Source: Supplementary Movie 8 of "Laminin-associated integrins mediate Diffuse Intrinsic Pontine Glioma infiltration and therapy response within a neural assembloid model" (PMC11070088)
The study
The authors ask which matrix proteins and integrin receptors DIPG cells use to adhere, migrate, infiltrate neural organoids and withstand treatment. They use patient-derived tumour cells and shRNA knockdown of integrin subunits α6, β1 or αV.

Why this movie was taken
It is one of four 2D time-lapses comparing a non-target scrambled shRNA control with the three knockdowns. This one shows a spheroid of SU-DIPG-XIII-FL cells (from a frontal lobe metastasis) carrying shRNA against ITGαV, a subunit of fibronectin-binding integrins. The spheroid was placed on tissue culture plastic coated with both laminin and fibronectin. Single panel, transmitted light (brightfield), greyscale, no fluorescent marker. The methods give a 20X objective and one image every 10 or 20 min for 24 h; the 145 frames fit 10 min, but no clock is printed. Scale bar 200 µm.

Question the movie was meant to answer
How do the spheroid and its cells behave on the coated surface over the recording when integrin αV is knocked down?

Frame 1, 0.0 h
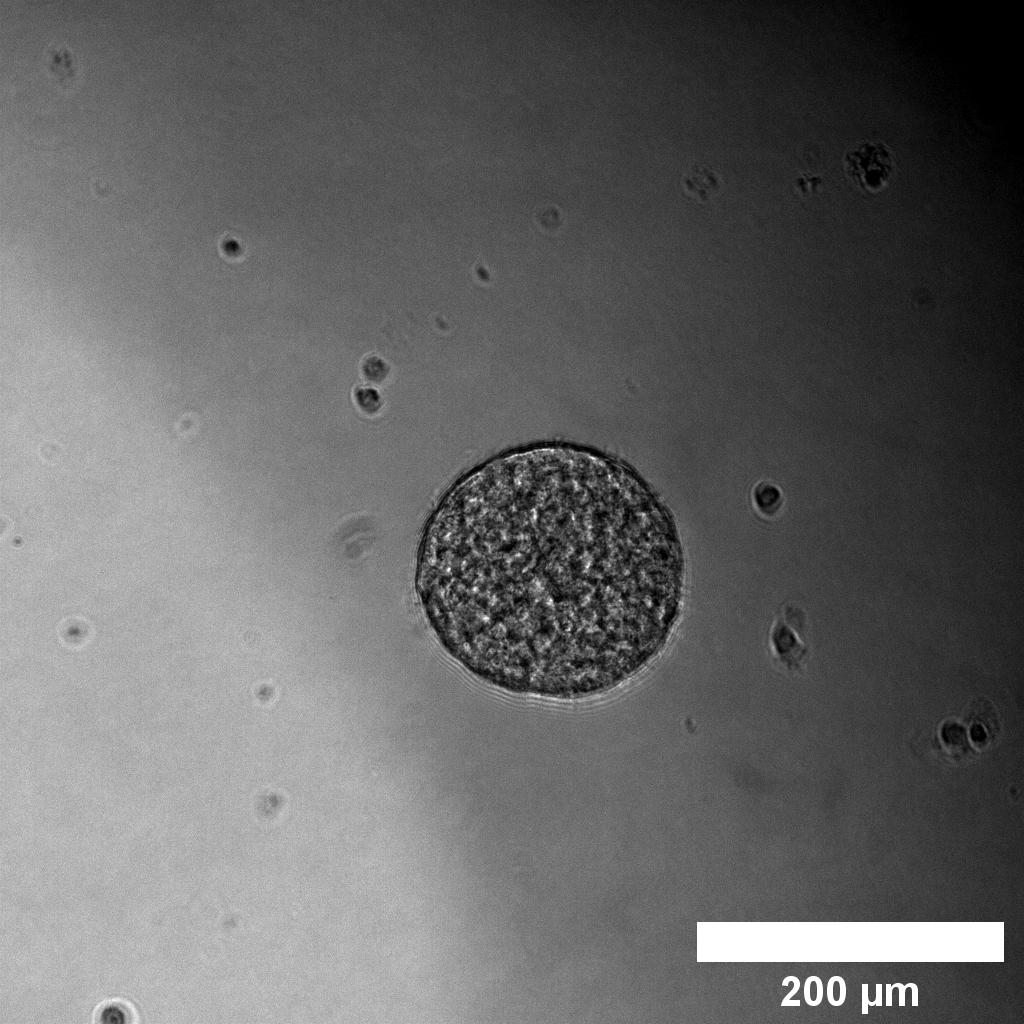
The SU-DIPG-XIII-FL cells are packed into a compact spheroid about 170 µm across, held together by cell-cell adhesion, and have not yet begun to spread on the laminin and fibronectin beneath them. The outline is smooth and nearly circular, single cells cannot be told apart within the dense mass, and only faint hair-like projections and no escaping cells surround it, as expected if cohesion and cortical tension still outweigh attachment to the surface.

In other adherent cells, integrin αβ pairs bind matrix outside and couple through talin to actin inside. That grip lets rim cells extend protrusions, pull, and leave the aggregate. Here shRNA targets αV, which pairs with β1, β3 and other β subunits to bind fibronectin and vitronectin. Laminin receptors such as α6β1 should remain, and α5β1, if expressed, could still bind fibronectin. The movie therefore tests whether αV is needed for spreading when laminin is also on offer; residual αV is possible too.

A few isolated cells or fragments lie around the spheroid. Most are round, but one or two beside it have a thin, irregular fringe, possibly early attachment or else cell damage. A single still cannot show whether the spheroid is anchored or merely resting.

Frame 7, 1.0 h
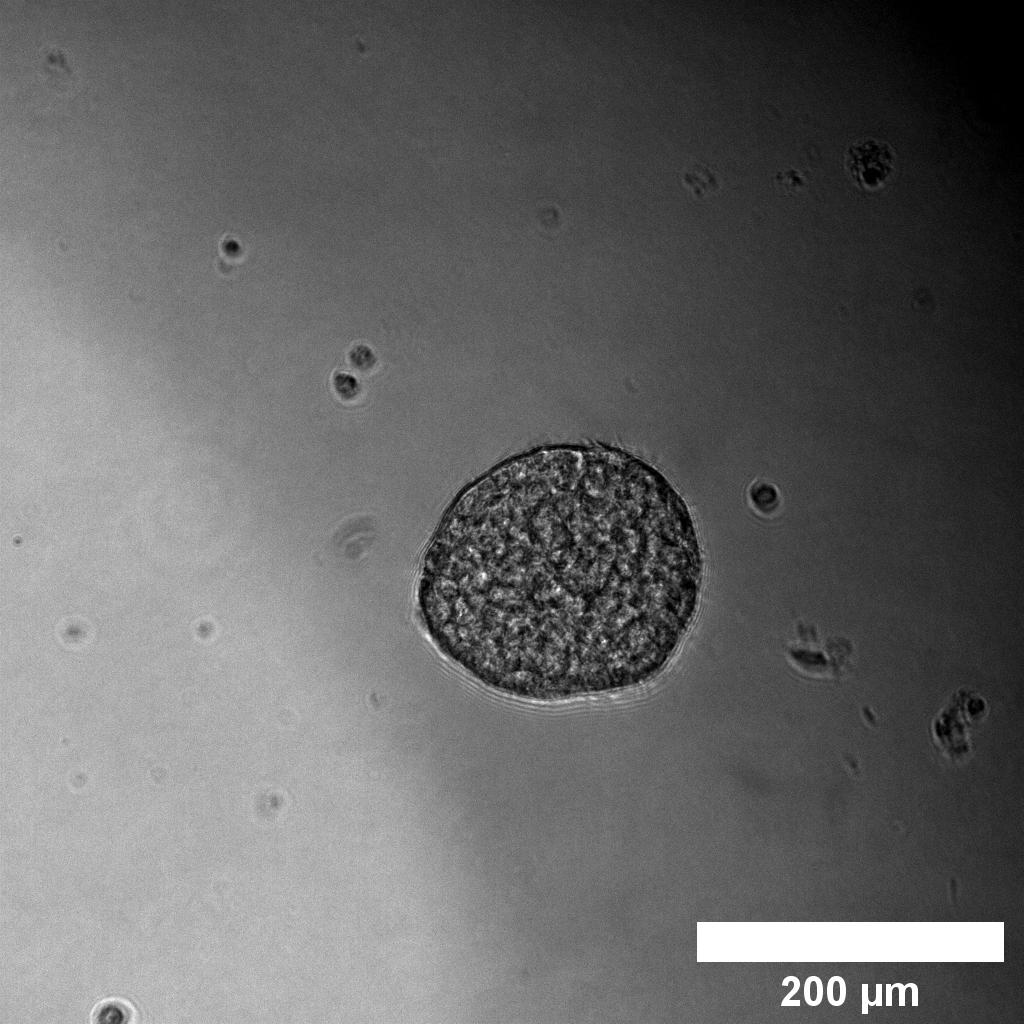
The spheroid is probably starting to engage the coated surface, but its cells still move as one body. It has widened gradually from about 173 to 183 µm, mostly by advance of the rim facing the fringed cells, while the opposite rim stayed nearly in place. The once circular outline now has flatter stretches and blunt corners, so tension and adhesion are no longer balanced evenly around the edge. Fine, hair-like projections show more clearly along parts of the rim than at the start. They may be filopodia or retraction fibres probing the matrix.

No cell has left the mass. If attachment is under way, α6β1 on laminin, α5β1 on fibronectin or residual αV could support it, but settling or slight rolling would also change the outline.

Nearby, the fringed cell shifts and changes shape, and a pair of round cells moves together by roughly 15 µm. Either could be active movement or drift of loosely held cells.

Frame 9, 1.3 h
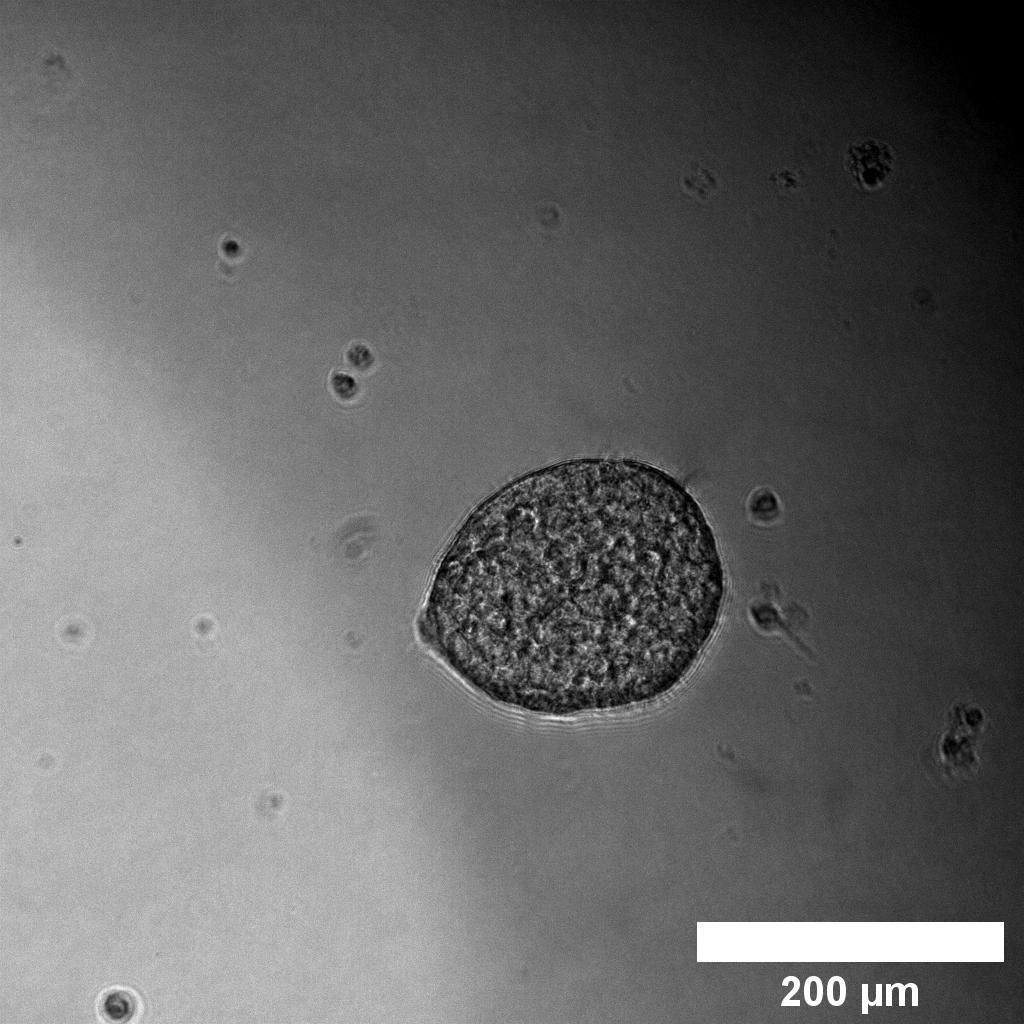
The spheroid now appears anchored on one side while the rest of its mass pulls away, so a local attachment is the best reading. At the margin farthest from the fringed cell, the rim has been drawn into a small beak. It was ragged when it first appeared and is now smoother and blunt. Its tip has hardly moved, whereas the opposite rim has advanced about 15 µm, lengthening the spheroid from about 183 to 199 µm with little change in width. Most nearby cells stay almost in place, which argues against stage drift.

A rim cell or its protrusion probably grips matrix there through remaining integrins, but passive tilting or rolling against a stuck point could look the same. No cell has left.

The fringed cell now has a compact body trailing a thin process about 30 µm long. Its body has shifted roughly 40 µm toward the spheroid in 20 min, fast for crawling, so tail contraction or pulling by unseen connections is possible. The process makes a live, attached cell likelier than a damaged one.

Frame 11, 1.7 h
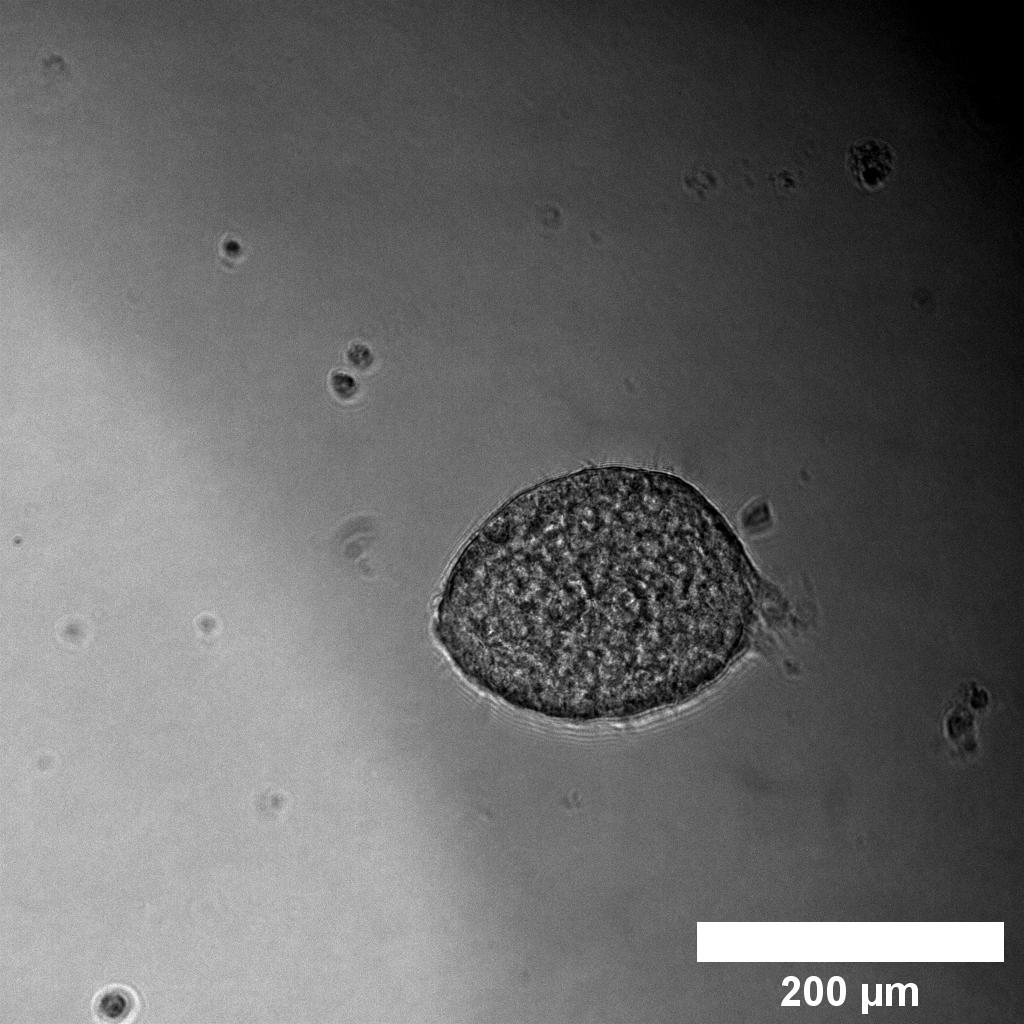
The spheroid is now being drawn toward the fringed cell, and its main grip seems to have shifted to that side. The rim there first came to a point where it met the cell. A fan of thin, irregular processes, about 35 µm long, now joins the two, and the cell's body can no longer be told apart. The leading rim has advanced about 20 µm. The beak on the opposite side flattened early and its tip moved about 10 µm inward, so the anchor inferred there was transient or weak.

The spheroid has lengthened from about 200 to 212 µm and narrowed only slightly, which suggests traction more than even spreading. Probably the attached cell, rim cells or both grip matrix through remaining integrins, such as α6β1 on laminin, while actomyosin pulls. Whether the fan belongs to the joined cell or to emerging rim cells is unclear.

The round cell beside this rim has turned angular, consistent with it beginning to attach. Fine projections persist along the rim, and no cell has clearly left.

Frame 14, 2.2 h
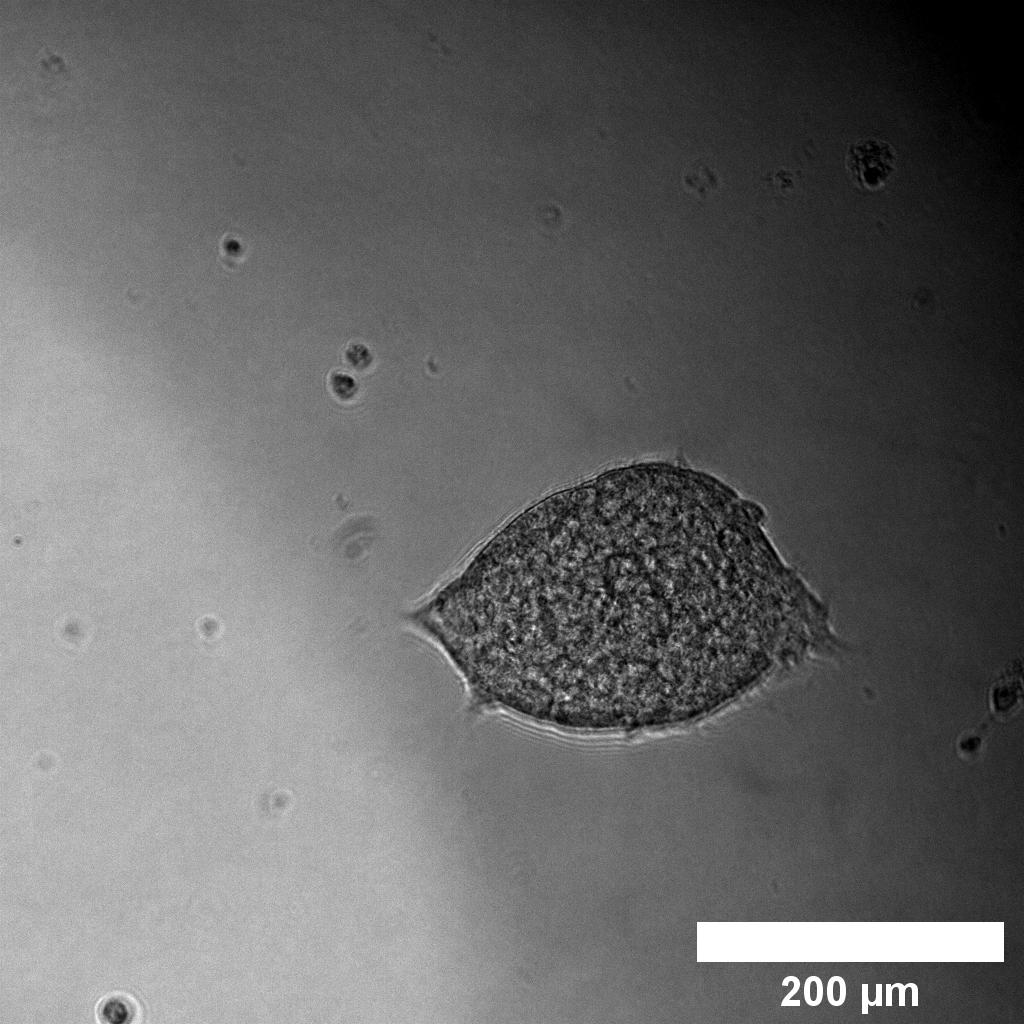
The spheroid is now gripping the surface at opposite ends and starting to spread. On the side away from the absorbed cell, the rim first sharpens, then extends a pointed process, and by 2.2 h its tip lies about 15 µm farther out. This weakens my earlier reading that this anchor was transient: the rim has probably gripped again. A second, smaller process nearby extends and then partly shortens, as if probing the matrix.

At the other end, the fan has become a broad, fringed corner filled by the advancing mass. The spheroid lengthens from about 210 to 270 µm without narrowing, so its footprint grows, favouring protrusion and spreading over one-sided pulling. Remaining integrins (α6β1, α5β1 or residual αV) probably transmit actomyosin force here, so αV knockdown has not blocked early attachment.

The angular cell stays almost still while the rim reaches it, and now forms a bump on the margin. Farther off, two clustered cells separate but remain joined by a thin strand. No cell has clearly left the spheroid.

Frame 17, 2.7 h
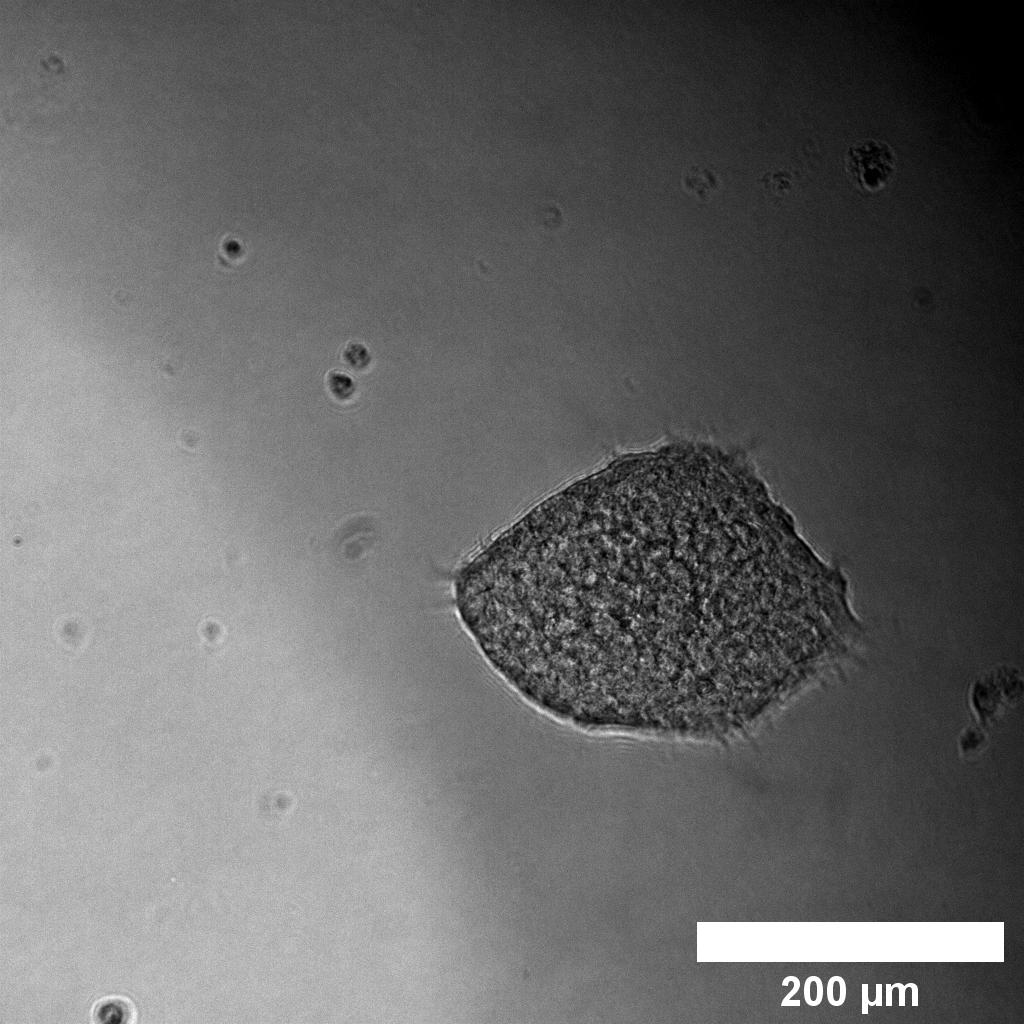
The spheroid has lost its pointed grip on one side while its attached front keeps spreading. The process away from the absorbed cell holds through 2.5 h, then that end recoils about 30 µm in 10 min and becomes blunt. So abrupt a release after a long hold suggests that an adhesion under tension failed, though active retraction is possible. The fine fibres projecting from the blunted end are probably retraction fibres. The smaller process nearby had already withdrawn by 2.3 h.

Meanwhile the fringe spreads along the opposite margin toward both flanks. The rim there advances about 15 µm, and the spheroid widens from about 173 to 190 µm. The cell that formed a bump is no longer distinguishable and has probably been incorporated or covered.

Protrusion is thus becoming broader but strongly one-sided. Many small contacts probably share the load better than one point. Remaining integrins could support them; whether αV loss weakens the failed anchor cannot be judged without the control. No cell has clearly left.

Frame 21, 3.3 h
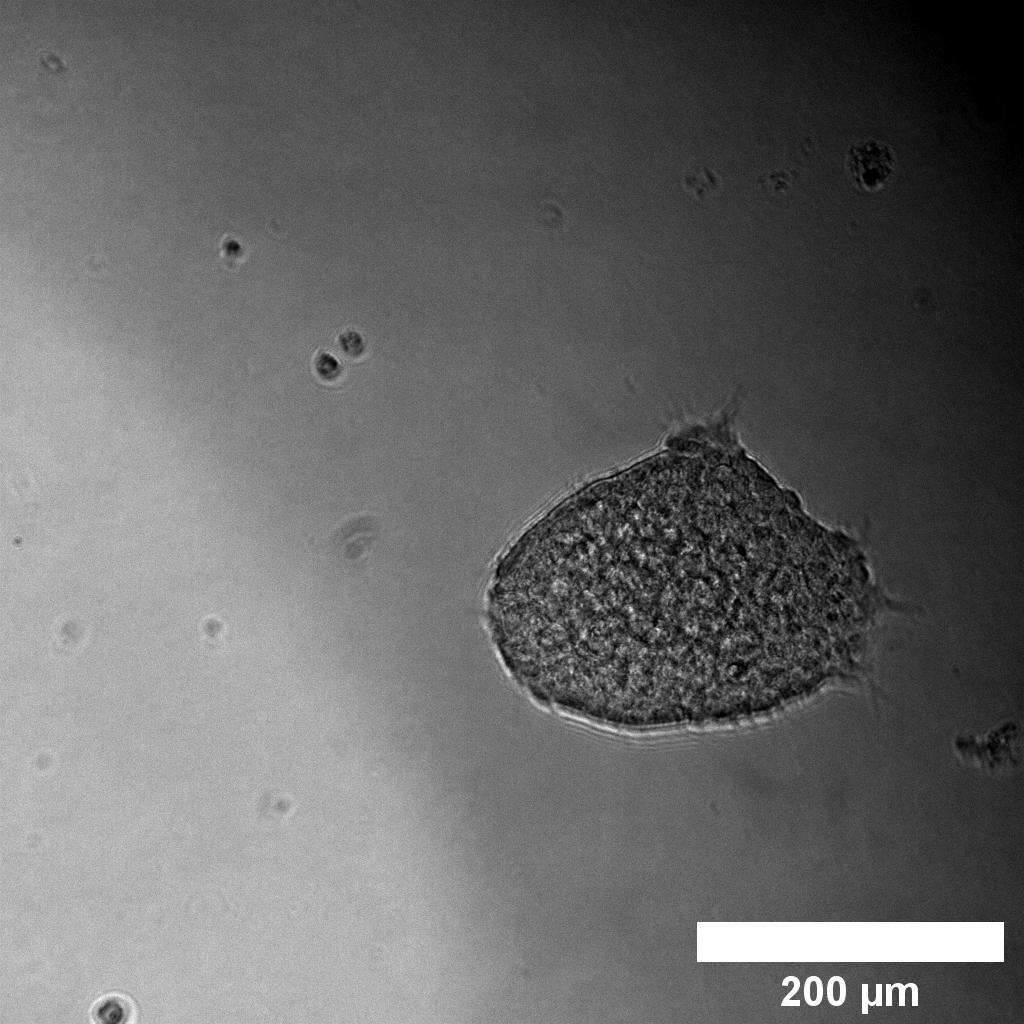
The spheroid's unanchored side rounds up under tension while the opposite side holds at two main corners. The blunted end retreats another 23 µm or so, nearly all by 3.0 h, then stalls as its fine fibres fade, which suits retraction fibres on a failed anchor. Cohesion and cortical tension probably dominate there.

My earlier view that protrusion was broadening no longer holds: the lower flank loses its fringe and smooths, while a knob of rim cells pushes out at the upper corner with a fan of fibres. The main front gains only about 10 µm, though by 3.3 h a process extends some 25 µm beyond it. Between these corners the rim becomes concave, as expected for an edge pulled taut between adhesions.

Overall length falls from about 265 to 252 µm, so spreading has paused rather than progressed. Remaining integrins probably support both grips, and no cell has clearly left. Farther off, the two strand-linked cells have drawn back together.

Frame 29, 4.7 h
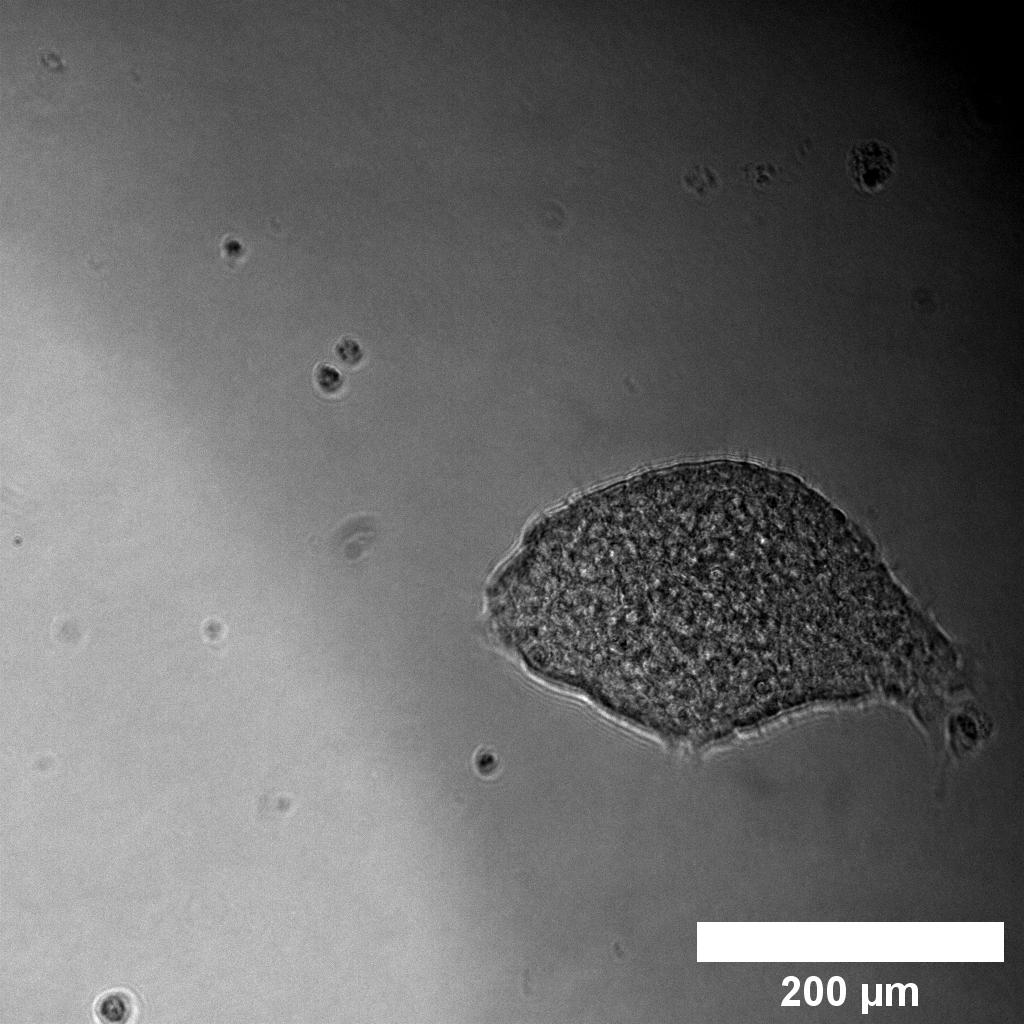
The spheroid is spreading again, and it trades older grips for a stronger front toward a neighbouring clump of cells. It lengthens from about 252 to 313 µm while narrowing slightly, so directed pulling probably contributes more than even spreading. The clump compacts and moves some 25 µm toward the spheroid. Rim cells extend processes to it by about 4.2 h, and the mass then fills a tapering corner behind them. This repeats the earlier capture of the fringed cell; attached neighbours may act as traction points, though here one rounded cell remains distinct.

The knob at the upper corner sharpens by 3.8 h, then withdraws gradually and is smooth by 4.7 h. The blunted end regrips, advancing about 17 µm by 4.0 h, then loses nearly all of it after 4.5 h. A small new point appears on the lower margin. Remaining integrins probably support this repeated attachment and release.

A loose round cell crosses roughly 260 µm in 40 min, probably drifting; it did not come from the spheroid, and no cell has clearly left.

